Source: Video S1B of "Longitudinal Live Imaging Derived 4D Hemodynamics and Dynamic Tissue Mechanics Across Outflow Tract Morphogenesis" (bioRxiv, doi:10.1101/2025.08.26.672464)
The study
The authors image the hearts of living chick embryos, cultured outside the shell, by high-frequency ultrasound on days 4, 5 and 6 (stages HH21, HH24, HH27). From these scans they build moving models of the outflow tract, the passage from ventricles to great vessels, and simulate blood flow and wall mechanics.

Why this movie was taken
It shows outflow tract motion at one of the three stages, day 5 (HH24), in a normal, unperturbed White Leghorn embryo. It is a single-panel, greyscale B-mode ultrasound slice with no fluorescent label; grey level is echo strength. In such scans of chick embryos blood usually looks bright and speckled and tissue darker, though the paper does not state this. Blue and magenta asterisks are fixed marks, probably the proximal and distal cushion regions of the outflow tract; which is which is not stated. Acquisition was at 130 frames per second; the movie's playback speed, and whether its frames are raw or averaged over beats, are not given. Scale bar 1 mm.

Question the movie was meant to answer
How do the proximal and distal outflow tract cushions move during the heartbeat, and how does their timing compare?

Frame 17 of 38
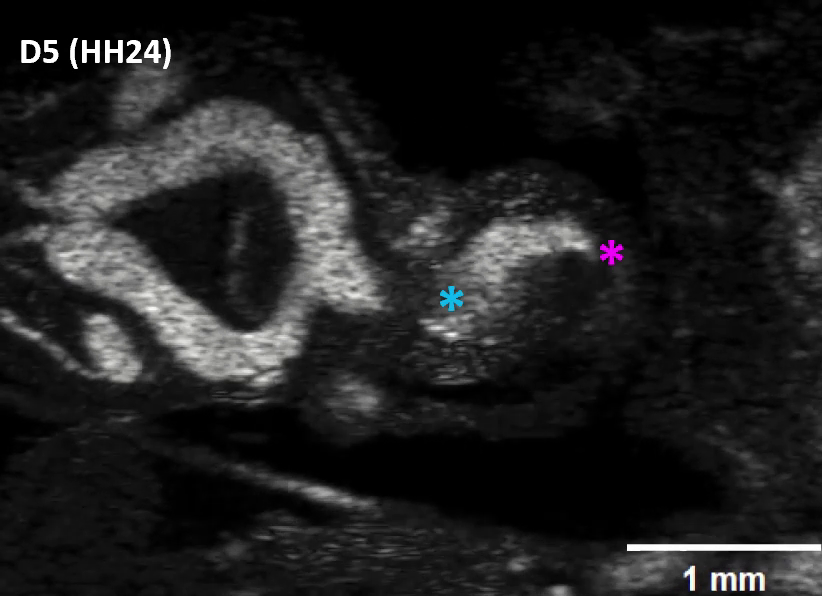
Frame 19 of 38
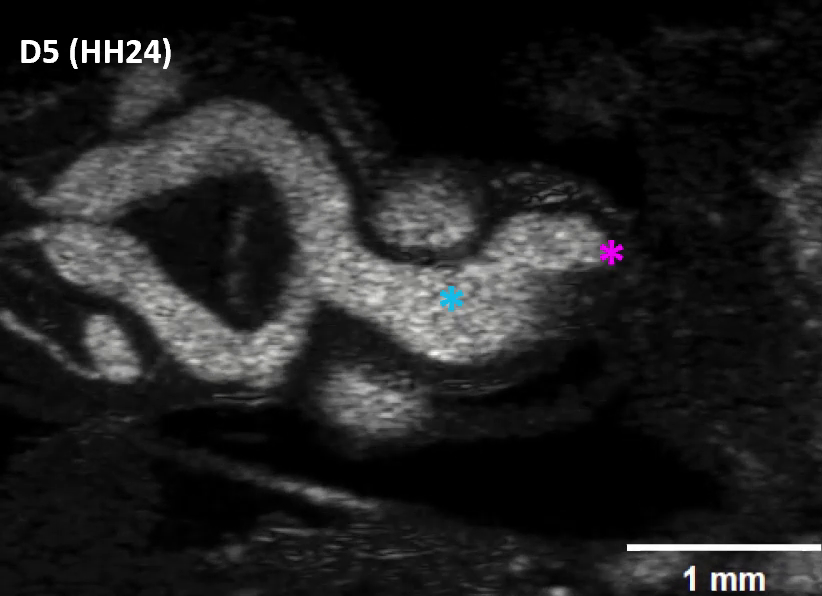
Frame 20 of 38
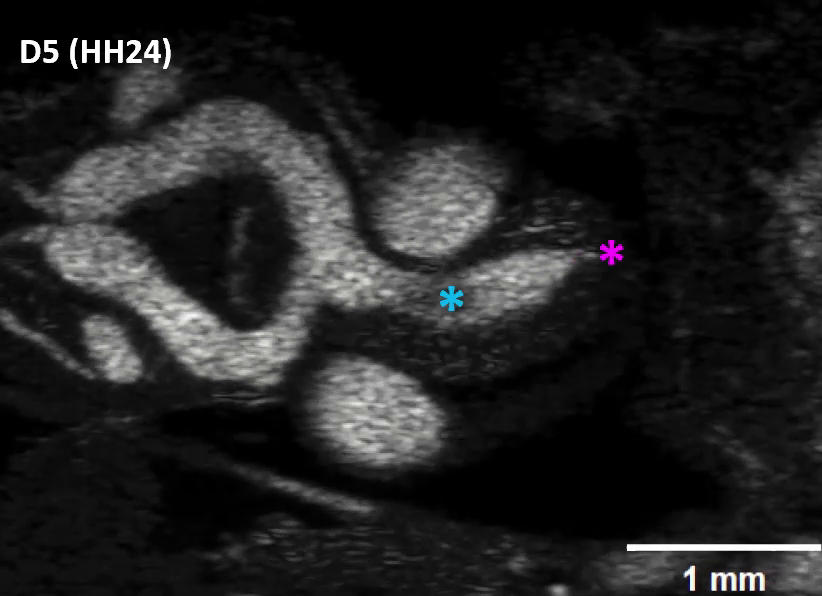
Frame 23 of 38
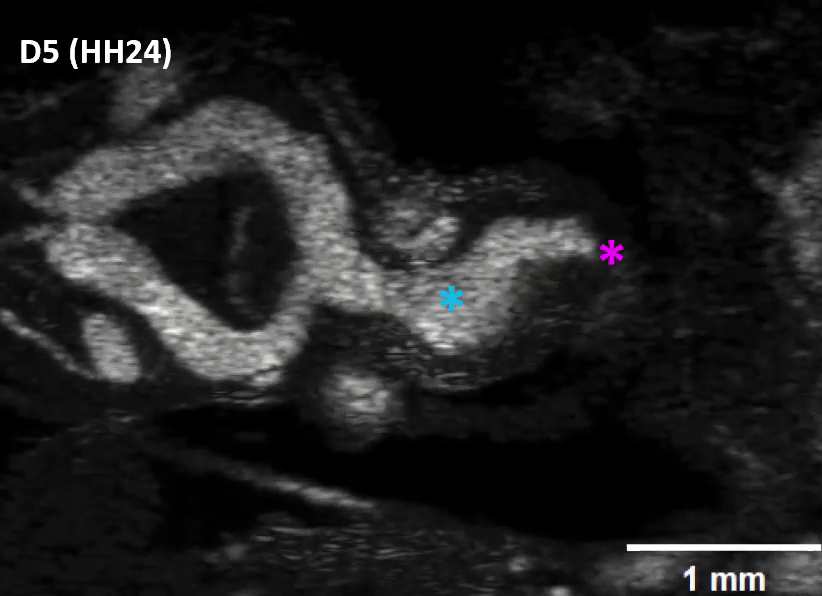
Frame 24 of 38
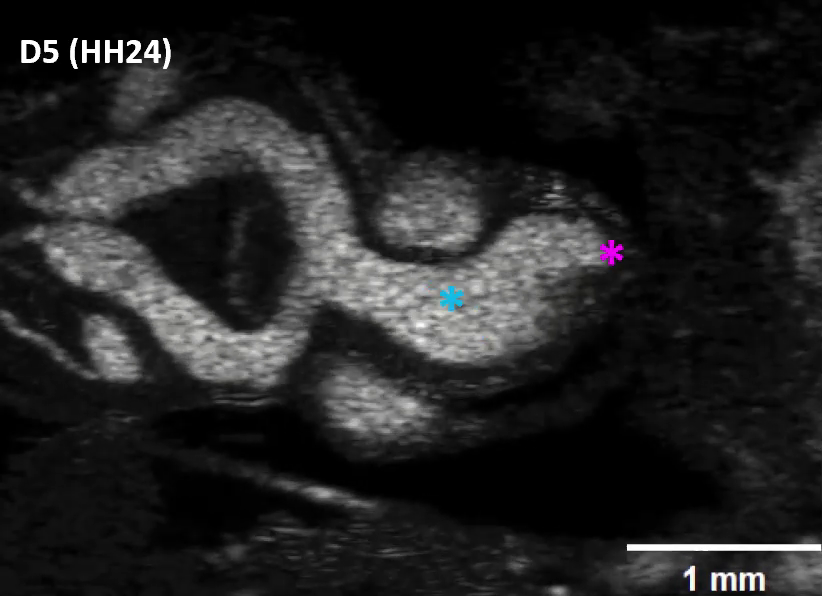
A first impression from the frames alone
The proximal tract holds a broad blood channel while the atria are collapsed and the distal cushions are still sealed, which may be atrial prefilling. Seen: in frames 26 and 17 both atria are faint remnants, a channel clearly wider than the thin streak of frames 12 and 22 reaches almost to the magenta mark, and dark tissue still separates the aortic sac from the blue mark. Known: the study reports proximal opening before distal opening, so the order is not new. Inference: the coincidence with collapsed atria raises the possibility that atrial contraction, transmitted through a relaxed ventricle, pushes blood into the proximal tract before ventricular ejection. The tract would then work as a short priming chamber with the distal cushions as the real exit gate. Early ventricular contraction, tract bending, or residual blood moved into the slice could look the same.

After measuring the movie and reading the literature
Heart outlet widens before its exit opens
In a five-day chick embryo heart, the near part of the outlet tube widens with blood while the far gate is still shut and the atria are emptied, but whether the atria push that blood in cannot be told from this movie, and a movie one day later shows the near part opening while the atria are still full.

The tests that would settle the cause could not be run: flow at the proximal cushions, ventricular volume, neighbouring slices and the phases between full and emptied atria are all missing from this HH24 movie. What follows separates what was seen from what is inferred.

The outflow tract of the day-5 chick heart has proximal cushions next to the ventricle (magenta mark) and distal cushions next to the aortic sac (blue mark). Seen: in both sampled phases with emptied atria and a shut distal gate (frames 17 and 26, one embryo, probably one averaged cycle), the lower atrium is 82-90% smaller than in frames 12 and 22 and the distal gap is as dark as when fully shut, 35-38 against 126 or more when open. The proximal channel is wider at 7 of 8 positions, about half of full opening, and slice lumen area rises 1.7-2.4 fold from frame 22 to 26 at 5 of 5 thresholds. The tract also arches at that moment, so slice area is not volume.

Untested: who pushes. The other stages give only indirect help. At HH27, in 3 of 3 sampled beats, the proximal window begins to open with the distal gate shut while both atria are still full. At HH21, in 4 of 4 sampled beats, the tract begins to reopen with the atrium near full. These beats come from one averaged cycle per stage, so each counts as one embryo. They speak against an atrial push as a general starter, but do not exclude it at HH24. Measurements against my reading: HH21 is not monotonic (frame 39 falls back, and equal tract areas occur with a full and an empty atrium); one HH27 step shows the upper atrium 14% smaller at one threshold; and the paper's HH21 volume curve has a small early rise that might be a filling wave.

I favour proximal opening by tract relaxation with filling from a full ventricle (about 45%), over early ventricular contraction (25%), atrial drive (15%) and slice shift (15%).

The state itself is in the source paper: Fig 1F e draws it beside a small atrium, and the text gives the opening order. Its volume curve cannot decide the matter, because wall motion was not modelled in the shut window. The nearest other work, at HH25, has the ventricle expanding beyond atrial contraction with the tract collapsed. What is left as new is a coincidence with atrial emptying in one embryo, not remarked on in the passages I read.

Verdict: observation confirmed and already pictured; the atrial-priming reading cannot be decided from these files.

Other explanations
1. Early ventricular contraction before the distal cushions yield (about 25%). For: the distal gate opens in the next phase (frame 14), with the atria just past minimum. Against: the ventricular side is brightest, not emptying, near the atrial minimum at HH21 and HH27. Missing test: ventricular area at HH24; cannot be run, the ventricle is dark in S1B (9-14).
2. Atrial prefilling as main driver (about 15%). For: coincidence in both HH24 phases. In the paper's Fig 1E the HH21 volume curve has a small extra rise near 0.25 of the cycle before the main one, which might be a pre-ejection filling wave. Against: proximal opening with full atria at HH27, 3 of 3 beats, and a first reopening at HH21, 4 of 4 beats. PMC6889516 (HH25) has the ventricle still expanding after atrial contraction with the tract collapsed. PMC8298253 mentions end-diastolic retrograde velocity at HH28, longer in ligated hearts. Missing test: Doppler at the proximal cushions; cannot be run. A later atrial contribution is not excluded.
3. Bending or through-plane shift with residual blood as the sole cause (about 15%). For: the channel arches when the atria empty, single slice, x=530 narrowed. Against: wider at 7 of 8 positions. Missing test: neighbouring slices; not supplied.
4. Averaging artefact: could blur edges; unlikely to give the same state at two phases with a dark gate.

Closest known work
Nearest: the source preprint itself, PMC12407944 (opened): same state and opening order; what is left as new is only the coincidence with atrial emptying, visible in Fig 1F e but not commented on in the passages read.
PMC6889516 (opened by keyword): HH25 whole-heart 4D ultrasound; same method and near stage, atrial-ventricular timing, tract collapsed and valve-like in diastole. Differs: no proximal-versus-distal cushion timing found.
PMC8298253 (opened by keyword): HH25/HH28, Doppler at the proximal tract. Differs: no cushion timing found.
PMC3402486 (opened by keyword): HH18, peristalsis-like tract motion. Differs: earlier stage, no atrial timing found.
PMC6498477 (abstract only): atrial-driven end-diastolic outflow after tetralogy repair; different setting.

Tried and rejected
Timing in ms and a full phase curve: the movie skips phases and holds frames. Ventricular area in S1B: not visible. Upper-atrium area at low thresholds: unreliable. My first version leaned on HH21 frame 33 and on the Fig 2B volume curve; both were withdrawn as main evidence: frame 33 is 1 of 4 beats and conflicts with 21 and 40, and wall motion was not modelled in the shut window. Earlier area ratio of 1.4 corrected to 1.7. Frame 39 of S1A is out of step and is reported, not used. Searches for atrial-driven outflow filling in embryos found no direct report; open PubMed Central titles and abstracts only.

